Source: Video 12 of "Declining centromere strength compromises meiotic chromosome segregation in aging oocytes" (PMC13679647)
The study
The authors examine what centromere proteins (CENP-A, CENP-B, CENP-C) do in mouse oocyte meiosis. They remove CENP-A acutely with TRIM-Away (TRIM21 mRNA plus an antibody injected into prophase-arrested oocytes), add extra CENP-C from injected mRNA, and film the living oocytes after release from arrest.

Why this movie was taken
It is one of four conditions in CENP-B knockout oocytes (control IgG or CENP-A antibody, each with mNeonGreen or mNeonGreen-CENP-C). This oocyte received TRIM21, control IgG and mNeonGreen-CENP-C, so CENP-A is not targeted. Single panel; only chromosomes are shown (H2B-mScarlet, magenta); the mNeonGreen channel is not displayed. Confocal z-stacks (70 µm deep) were taken every 6 min at 37°C; how they were projected for this movie is not stated. The movie starts at germinal vesicle breakdown (GVBD); the printed clock runs from 0.0 to 13.9 h. Scale bar 10 µm.

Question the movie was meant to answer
In an oocyte lacking CENP-B, with CENP-A not targeted and extra CENP-C expressed, how do the chromosomes move, arrange themselves and separate over time?

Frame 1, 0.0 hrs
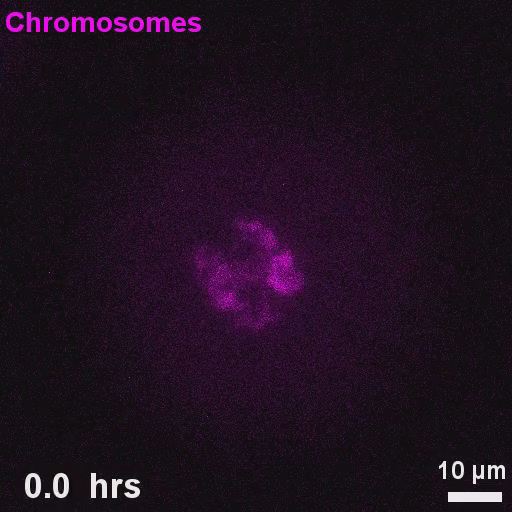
The mouse oocyte is leaving its long prophase arrest and starting meiosis I with, normally, 20 bivalents, each a pair of homologous chromosomes held together by crossovers and cohesin. After the nuclear envelope breaks down, microtubules assemble around the chromosomes without centrosomes. Kinetochores then attach the bivalents to this spindle, and over several hours they align, the spindle moves to the cortex, and the homologs separate, one set going into a small polar body. Each kinetochore is built on a centromere, where CENP-C links CENP-A nucleosomes to the microtubule-binding outer layer; in other work, CENP-B bound to satellite DNA also helps retain CENP-C. This oocyte lacks CENP-B, keeps its CENP-A because the injected antibody is control IgG, and carries extra CENP-C, so it tests whether that combination supports segregation.

At GVBD, the chromosomes have not yet gathered on a spindle. H2B marks condensing clumps in an open, broken ring about 20 µm across, probably still outlining the former nucleus, with the darker interior perhaps where the nucleolus was. Individual bivalents cannot be resolved. Faint H2B signal fills the surrounding cytoplasm, probably unincorporated histone, and shows the chromosomes lying near the middle of the large cell. Spindle and kinetochores are unlabelled here, so their state must be inferred from chromosome behaviour.

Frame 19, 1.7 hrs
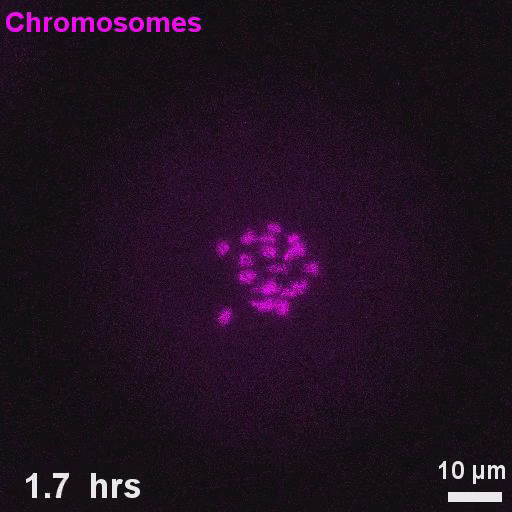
The chromosomes have condensed into separate bodies and are moving on a young spindle, but they are not yet aligned. Over the first half hour, the diffuse H2B clumps sharpen and draw together into a more compact group, as condensin compaction and the loss of the nuclear boundary would produce. The bodies then individualise and spread apart until about 1.4 h, several lying around the rim, before most regroup by 1.7 h into a cluster roughly 15 µm wide.

In other mouse oocytes, a growing microtubule ball and chromokinesins push bivalents outward at this stage, so the same forces probably drive this spread. Some bodies look elongated at 1.4 h, perhaps bivalents under early tension, though overlapping neighbours could look the same.

Two bodies now lie a few micrometres outside the cluster. Such outliers are compatible with normal early prometaphase, when stable end-on kinetochore attachments are still scarce, so they are not yet evidence of a centromere defect. No homologs have visibly separated, and the group remains near the cell centre.

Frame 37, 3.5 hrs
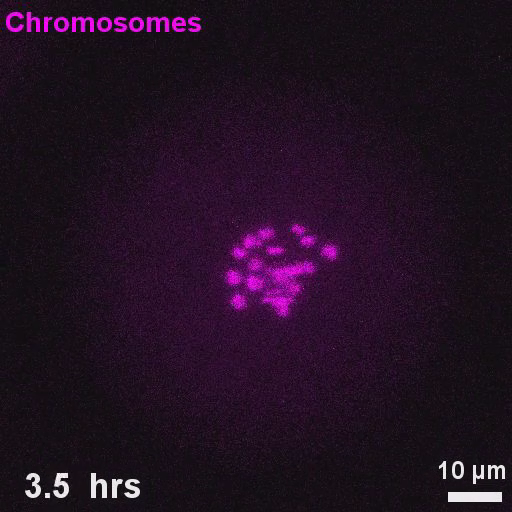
The oocyte's chromosomes are still in prometaphase: they gather partway toward a plate but do not hold it. Between 2.0 and 2.9 h, many bodies lengthen roughly parallel to one another and most stack into a column about 9 µm wide and 20 µm long, with single bodies off either side. The shared orientation suggests that the spindle is becoming bipolar and that some bivalents are being stretched along its axis, though side-by-side overlap could contribute.

By 3.5 h the group has broadened again to about 20 µm, with rounded bodies around a denser core. In other mouse oocytes, kinetochore attachments are repeatedly made and corrected at this stage, so the loosening probably reflects unstable attachments; spindle rotation could also change the view.

Bodies that stray, including a pair at 2.3 h, appear to rejoin the group, supporting the earlier reading that outliers are not necessarily lost. Anaphase has not begun, and the group has not moved to the cortex.

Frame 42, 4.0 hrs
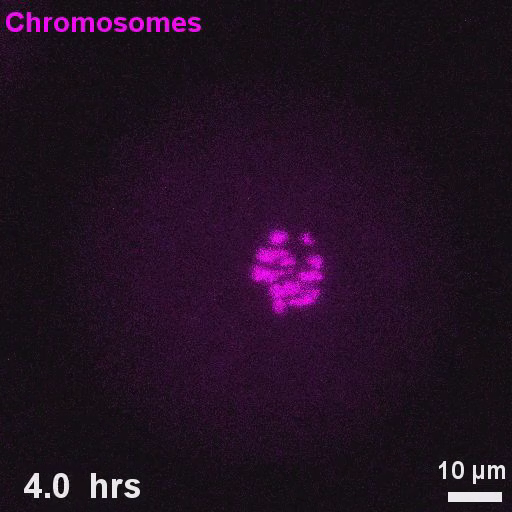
The bivalents are congressing again, drawing back toward a probable spindle equator after the loosening seen at 3.5 h. The group narrows steadily from about 20 to 13 µm while its other dimension stays near 16 µm. Bodies on both flanks move inward, and the scattered outliers rejoin, so none has been left behind.

The narrowing runs along the same axis as the elongated bodies, which by 4.0 h lie in roughly parallel rows. That fits bivalents being drawn toward the middle of a bipolar spindle and stretched between its poles, probably by chromokinesins pushing on the arms and by kinetochores gaining attachments to opposite poles. A turning spindle could contribute to the changing outline.

Alignment is still incomplete: the group is broader than the earlier 9 µm column and has gaps. The kinetochores on CENP-B-null centromeres with extra CENP-C therefore appear compatible with congression, although this movie cannot show attachment directly. Homologs have not separated, and the group remains far from the cortex.

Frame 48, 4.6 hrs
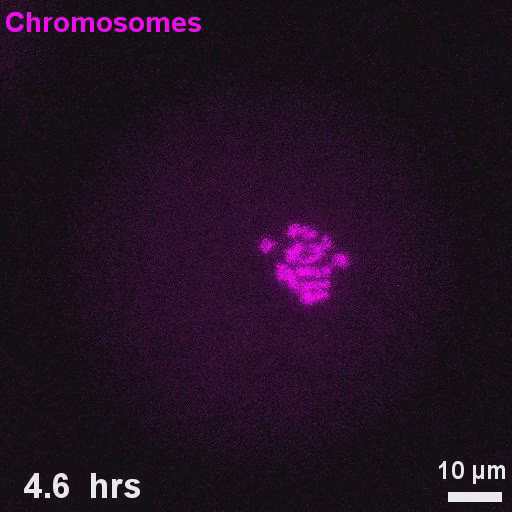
The oocyte is sorting its bivalents into alignment, but unevenly. After the previous narrowing, the group first loosens into a rounder, more open cluster around 4.3 to 4.4 h. It then tightens quickly: by 4.6 h several elongated bodies lie stacked in parallel rows in the lower half, within a main group about 10 µm wide. These are probably bivalents stretched between opposite poles, so some kinetochores seem able to bear tension despite lacking CENP-B.

Meanwhile, two rounded bodies, one on each flank, end up farther out, the left one clearly detached. They may be bivalents pulled toward the poles by attachments not yet corrected, as is common in normal prometaphase. They could be unpaired homologs, but H2B alone cannot show this.

The whole group has shifted about 3 µm off its earlier position, perhaps as the spindle moves or turns, but it remains far from the cortex. Anaphase has not begun.

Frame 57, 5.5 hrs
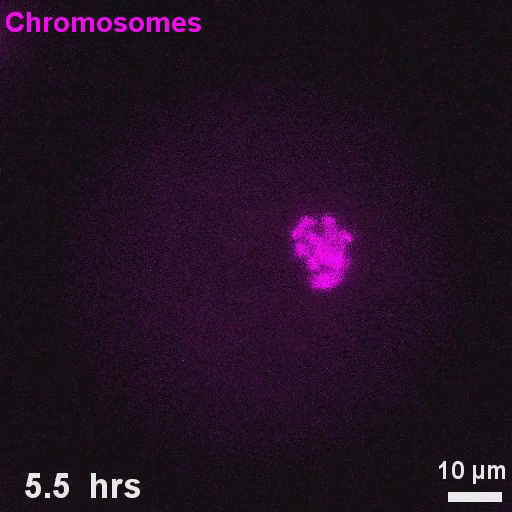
The bivalents are drawing into a tighter group, but the oocyte has still not settled them on a stable plate. The detached body on the left flank joins a loose arc of rounded bodies by 4.7 h, and the group then narrows to about 10 µm by 4.9 h. Single bodies protrude from both flanks again at 5.1 h, then merge into the group, leaving none isolated at 5.5 h. This recovery suggests that stray bivalents can still be pulled or pushed back, probably as faulty kinetochore attachments are released and remade. It does not prove that their homologs are paired.

The parallel rows of 4.6 h are lost, and the bodies now overlap in a lobed cluster about 12 by 14 µm. Bivalents may have lost tension or reoriented, but a tilted spindle would also hide the rows. The group has drifted about 3–4 µm farther off-centre, possibly early spindle migration, yet remains well inside the cell. No anaphase separation is visible.

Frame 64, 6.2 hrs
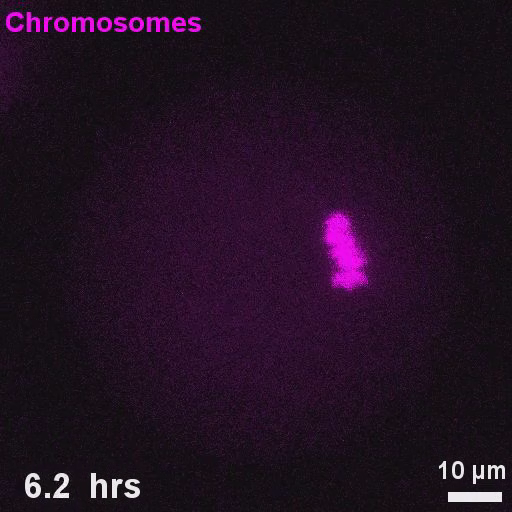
The oocyte has now packed its bivalents into a metaphase-like plate. The group is still about 11 µm wide at 5.6 h, with one body protruding from a flank, but narrows quickly by 5.9 h. After bodies bulge briefly from one side at 6.0 h, it tightens to roughly 5–6 µm wide and 14–15 µm long, with no separate outliers visible. This probably means that most homolog pairs have gained attachments to opposite poles, balancing the pulls on them. A spindle turning edge-on could exaggerate the narrowing.

The lower end remains wider, perhaps a bivalent stretched across the plate or slightly out of line. Kinetochores lacking CENP-B but supplied with extra CENP-C therefore appear able to support alignment, though whether the plate will hold is unknown.

The plate has also shifted about 4 µm farther from the cell centre, roughly perpendicular to its length. That strengthens the case for spindle migration, normally actin-driven, with one pole leading toward the cortex. Homologs have not separated.

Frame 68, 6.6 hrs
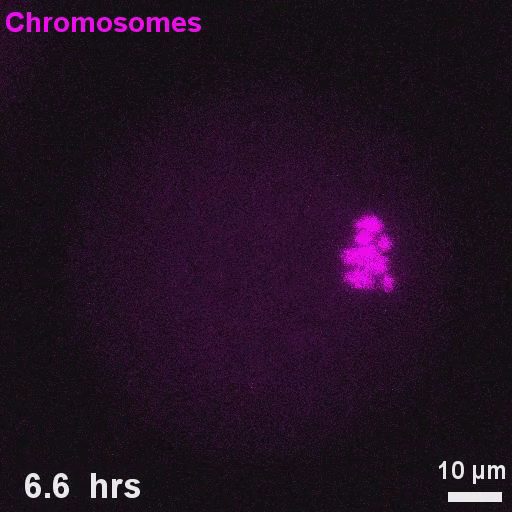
The oocyte's metaphase-like plate is moving toward the cortex and is probably beginning to tilt out of its edge-on view. Until about 6.4 h it stays narrow, with one body at its lower end stretched across it, as a bivalent pulled toward opposite poles would be. By 6.6 h the group has widened from about 7 to 9 µm while its length stays near 14 µm, and single bodies start to show along its cortical side, two of them small and rounded.

Widening at constant length is what a disc-shaped plate does when its spindle turns slightly toward the viewer: a tilt of roughly 10° would be enough, and no chromosome need leave the plate. Some bivalents may also be losing alignment, since the spindle is unlabelled. One rounded body lies where the end of the stretched body was, so a pair coming apart early cannot be excluded, but no second chromosome set forms, and nothing here shows anaphase.

The plate's centre has advanced another 4 µm or so toward the nearest cortex, further supporting spindle migration, but it has not arrived.

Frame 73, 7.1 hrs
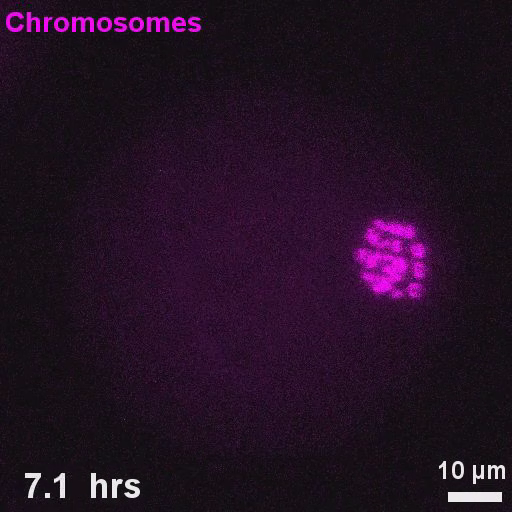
The oocyte is probably turning its spindle so that the plate is seen obliquely, while the chromosomes continue toward the cortex. The change is fast: between 6.7 and 6.8 h the group widens from about 10 to 13 µm, then stays near 12 µm, while its length remains about 14 µm throughout. By 7.1 h it is nearly round, with many separate bodies and a row of rounded ones along its cortical side.

A steady length with a changing width fits a disc tilting by some 20–25° better than bivalents scattering along the spindle, because no body leaves the group. Partial loss of alignment could add to it, since neither spindle nor kinetochores are labelled here. In a control oocyte of the same study with labelled microtubules, the chromosome group likewise broadens and narrows again on an intact bipolar spindle before a normal anaphase, so this spread is not by itself a centromere defect. Homologs have not separated, for there is no gap dividing two sets.

The group's centre has moved another 4–5 µm, bringing its leading edge within roughly 5 µm of the cortex, so probable spindle migration is nearly complete.

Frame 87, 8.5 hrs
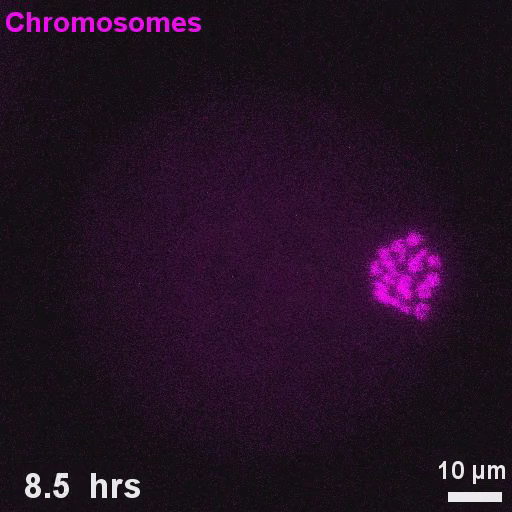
The oocyte is holding its chromosomes together close to the cortex, probably as a plate on a rocking spindle, and has not started anaphase. Bodies close up around 7.6 h, with one protruding on the cortical side, and from 8.0 to 8.2 h many lie as parallel bars along the probable spindle axis while the group narrows to about 10 µm. By 8.5 h they appear again as mostly rounded, separate bodies in a group about 12 µm wide. Its length hardly changes, staying near 13–14 µm throughout.

The bars suggest that many bivalents are still joined and under tension, and the repeated change from bars to rounded bodies at nearly constant length fits a plate seen alternately more edge-on and more obliquely. Kinetochore attachments may also still be released and remade, and any that remain faulty could keep the spindle checkpoint active and delay cohesin cleavage, but H2B shows neither. At 8.5 h, the wait is still compatible with normal mouse meiosis I timing.

The leading edge now lies roughly 3 µm from the cortex, so probable spindle migration has slowed near its destination.

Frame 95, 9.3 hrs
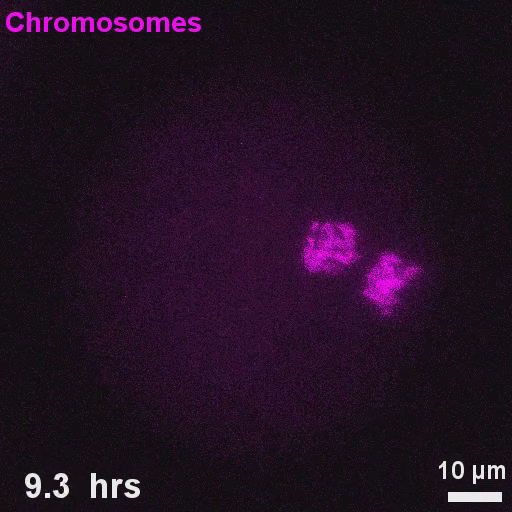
The oocyte has entered anaphase I: its homologs have come apart into two sets. From 8.5 to 9.1 h, the rounded bodies barely change position relative to one another, as bivalents held on a plate would; about 15 can be told apart, fewer than 20 bivalents because some overlap. At 9.2 h smaller, more numerous bodies spread along an oblique axis, and by 9.3 h two groups of similar size lie about 12–13 µm apart, centre to centre. This abrupt, collective split fits APC/C activation and separase cutting arm cohesin, with the spindle then pulling the homologs apart.

The sets separate largely within the plane of view, so the plate was probably seen obliquely rather than face-on just before, unless the spindle turned within minutes.

No separate body is visible between the sets, although a protrusion extends from the cortical one. CENP-B-null kinetochores with extra CENP-C thus appear able to support bulk segregation, but equal numbers cannot be verified. The inner set has moved about 17 µm into the cell, while the cortical one lies some 4 µm back from where the plate was, so the whole spindle has probably shifted or turned as it elongates. No polar body is visible yet.

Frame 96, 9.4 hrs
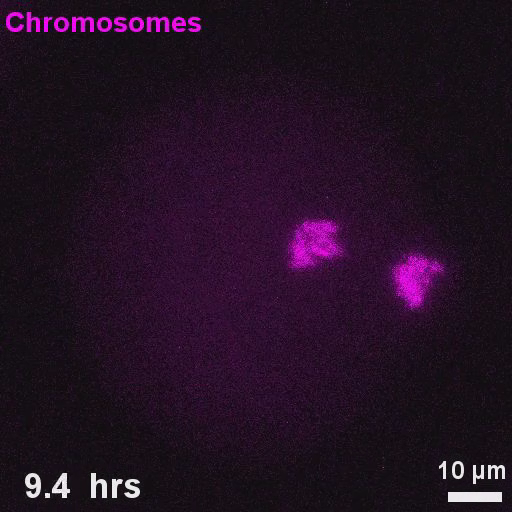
The oocyte is carrying anaphase I forward quickly: its two homolog sets move from about 13 to 20 µm apart, centre to centre, within one 6 min interval, or roughly 1 µm/min. Such a large gain probably includes spindle elongation (anaphase B), with sliding midzone microtubules pushing the poles apart, as well as kinetochore fibres pulling chromosomes poleward. Without a spindle label, their shares cannot be separated.

The cortical set now moves farther, about 5 µm outward against roughly 3 µm inward for the other, the reverse of the previous interval. The line joining them also turns about 10°, supporting some spindle rotation. The faint cytoplasmic H2B signal now tapers into a blunt bulge around the cortical set, while the oocyte's outline beside it flattens, so the cortex is probably protruding to form a polar body. In other mouse oocytes, this protrusion likewise begins only after anaphase onset, as actin pushes the spindle into the cortex (PMC6168559).

Both sets tighten, and the protrusion stays with the cortical set. No H2B-labelled body lags between them, strengthening the case for clean bulk segregation without CENP-B, although counts remain unknown.

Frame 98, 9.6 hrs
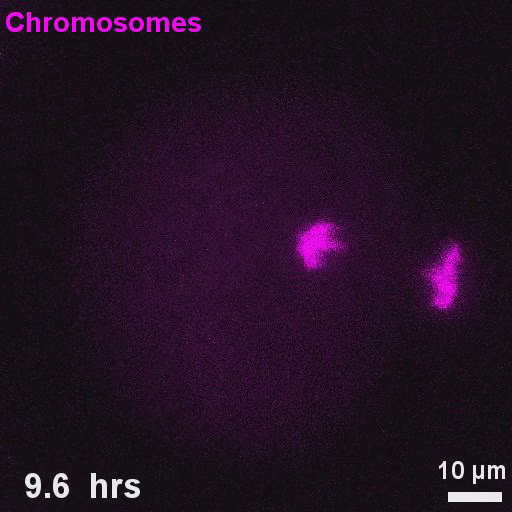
The oocyte is in late anaphase I and is pushing one homolog set into a forming first polar body. The sets separate from about 20 to 23 µm by 9.5 h but gain only about 1 µm more by 9.6 h, so the fast phase is ending. Almost all of this movement belongs to the cortical set, which advances 5–6 µm while the inner one stays nearly still. It now lies beyond the oocyte's earlier round outline. The faint cytoplasmic signal narrows abruptly, from about 40 µm across near the spindle middle to under 20 µm around this set, with a visible step on either side, which is the outline expected of a polar body being pinched out. Midzone sliding, and probably actin pushing the whole spindle, drive the set outward; neither is labelled.

Both sets compact, and the cortical one flattens into a plate about 12 µm long across the spindle axis; its former protrusion becomes one end of that plate. Short projections on each set point toward the other, probably arms trailing behind the leading centromeres, as expected for telocentric mouse chromosomes. No bridge or lagging body is visible between them, and a closed polar body cannot yet be confirmed.

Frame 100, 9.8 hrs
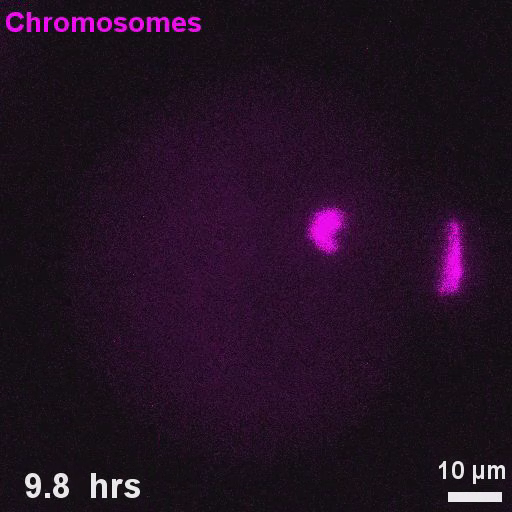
The oocyte is finishing anaphase I and probably entering telophase: its homolog sets have stopped separating and are consolidating. They stay about 24 µm apart throughout, so spindle elongation appears complete. Instead, both shift together by about 3 µm, as a still-connected spindle that turns or slides would carry them; the oocyte's outline does not move with them.

The projection on the cortical set is drawn in by 9.7 h, leaving a smooth plate about 14 µm long and only 3–4 µm wide. The inner set loses its projection more gradually and rounds into a crescent about 8 µm long, its hollow facing its partner. Trailing arms have probably caught up with their centromeres as each set compacts, although changes in orientation could contribute. The cortical set may be flattened against the polar body membrane, while the inner set gathers toward its pole.

The space between them remains free of H2B-labelled bridges or laggards, further supporting clean bulk segregation. The faint cytoplasmic signal shows the cortical set in a small rounded bulge about 20 µm across, joined to the oocyte by a slightly narrower neck. The cleavage furrow is therefore probably in place, though this signal cannot show whether it has closed.

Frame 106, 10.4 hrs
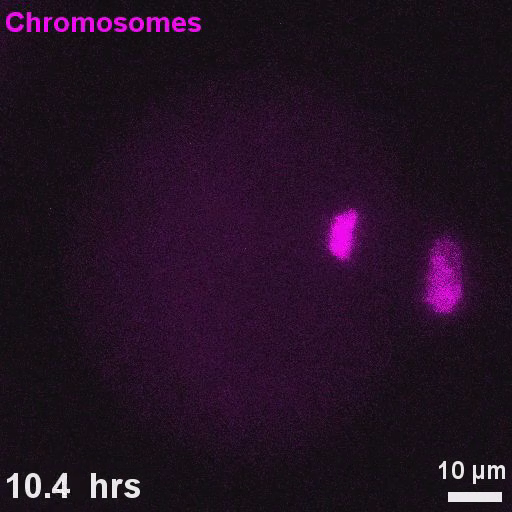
The oocyte is probably passing from telophase I toward meiosis II, with its two homolog sets now behaving differently. The inner set remains strongly condensed: its hollow fills by about 10.0 h, leaving a compact rod about 9 by 4 µm. In normal mouse oocytes, CDK1 activity soon rises again and chromosomes enter meiosis II without rebuilding a nucleus; the lack of visible decondensation here fits that.

The cortical set gradually broadens from 3–4 to about 6–7 µm, dims and becomes smoother while staying about 14 µm long. Its chromatin may be decondensing inside the polar body, which would suggest a separate cytoplasm. However, the flattened plate turning face-on would also spread and dim its H2B signal.

The sets come back from about 24 to 20 µm apart, slowly at first and faster after 10.2 h. The inner one moves about 3 µm toward the cortex, and the cortical one starts to slide along the oocyte's surface. The anaphase spindle is probably shortening or dismantling, although tilt could contribute. The gap stays free of H2B-labelled bridges, but polar body closure remains unproven.

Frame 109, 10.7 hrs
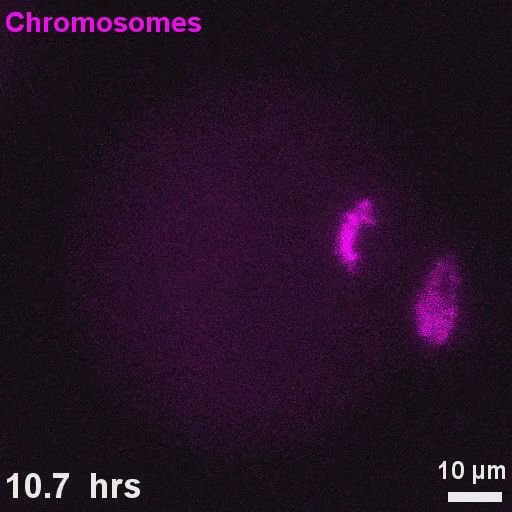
The oocyte is probably moving its retained chromosomes into meiosis II, loosening the tight telophase packing without decondensing them. Between 10.5 and 10.7 h, the inner set lengthens from about 9 to 14 µm and thins into a crescent, with short, bright projections at its ends that are probably chromosome arms or individual dyads. New microtubules may be spreading and capturing these chromosomes as the meiosis II spindle starts to form, although rotation could also make the set look longer and thinner. It is not yet a straight metaphase II plate.

The cortical set continues to dim and spreads to about 18 by 8 µm, with a darker patch at its narrower end. Growth in length as well as width makes a simple turn of the earlier 14 µm plate less likely and favours real chromatin loosening, probably inside the polar body.

The sets stay about 20 µm apart, but the line joining them turns roughly 15° as the cortical set slides sideways, perhaps as the polar body shifts. The gap remains free of H2B-labelled chromosomes.

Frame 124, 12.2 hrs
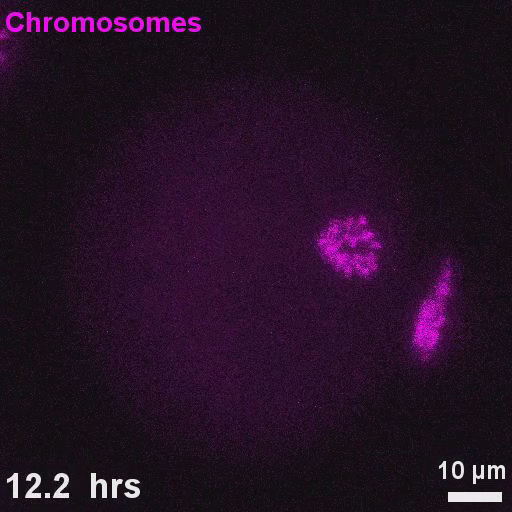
The oocyte has resolved its retained chromosomes into individual bodies and is probably assembling a meiosis II plate, bypassing interphase. The change is fast at first: by 10.9 h the crescent breaks into short, bright bodies, with one on each flank, and by 11.2 h these form a round cluster. It then stays about 12 µm across, with a darker centre by 12.2 h. These are probably dyads, sister chromatids still joined at their centromeres. The flank bodies rejoining suggests congression by new spindle microtubules, and the steady, roughly ring-shaped group fits a metaphase II plate seen face-on, though prometaphase is also possible.

The cortical set narrows from about 8 to 5–6 µm and brightens between 10.9 and 11.2 h, then holds a tapered shape. Its earlier loosening was therefore not lasting decondensation: either its chromatin recondensed, or the flattened set tilted and turned back. The gap still contains no visible H2B-labelled chromosomes, but accurate chromosome number remains unproven.

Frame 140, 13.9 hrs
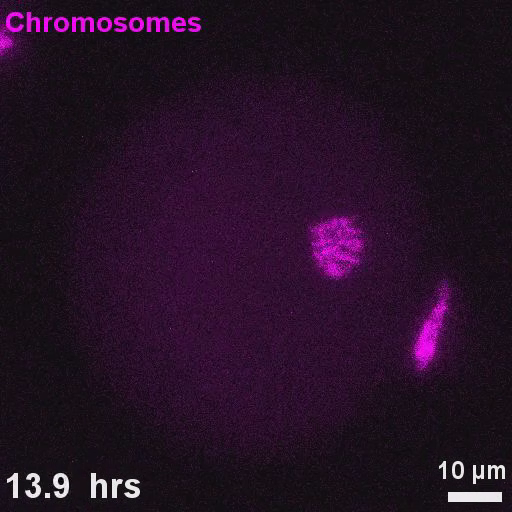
The oocyte is holding its retained chromosomes in one group as it organises a probable meiosis II spindle, with no visible anaphase II. By about 13.0 h most bodies lie as roughly parallel bars, and by 13.9 h the group has narrowed from about 12 to 10 µm across while staying near 12 µm long. These are probably dyads sharing the orientation of a bipolar spindle. A body protruding at 13.5 h is drawn back in. The darker centre is lost, so either the spindle is turning or the dyads are still congressing. The group also drifts inward, its nearest chromosomes going from about 5 to 8 µm from the oocyte's edge, mostly after 13.0 h.

Normal mouse eggs wait at metaphase II because Emi2 restrains APC/C until fertilization, and this unsplit group is compatible with that.

The cortical set slides about 4 µm along the oocyte's surface between 12.6 and 12.8 h, and in the same few minutes narrows and brightens, then hardly changes. So abrupt a change probably reflects the polar body shifting and turning more than gradual chromatin compaction. With no H2B-labelled laggard seen between the sets, CENP-A plus extra CENP-C appears compatible with bulk meiosis I segregation without CENP-B; chromosome counts remain unknown.

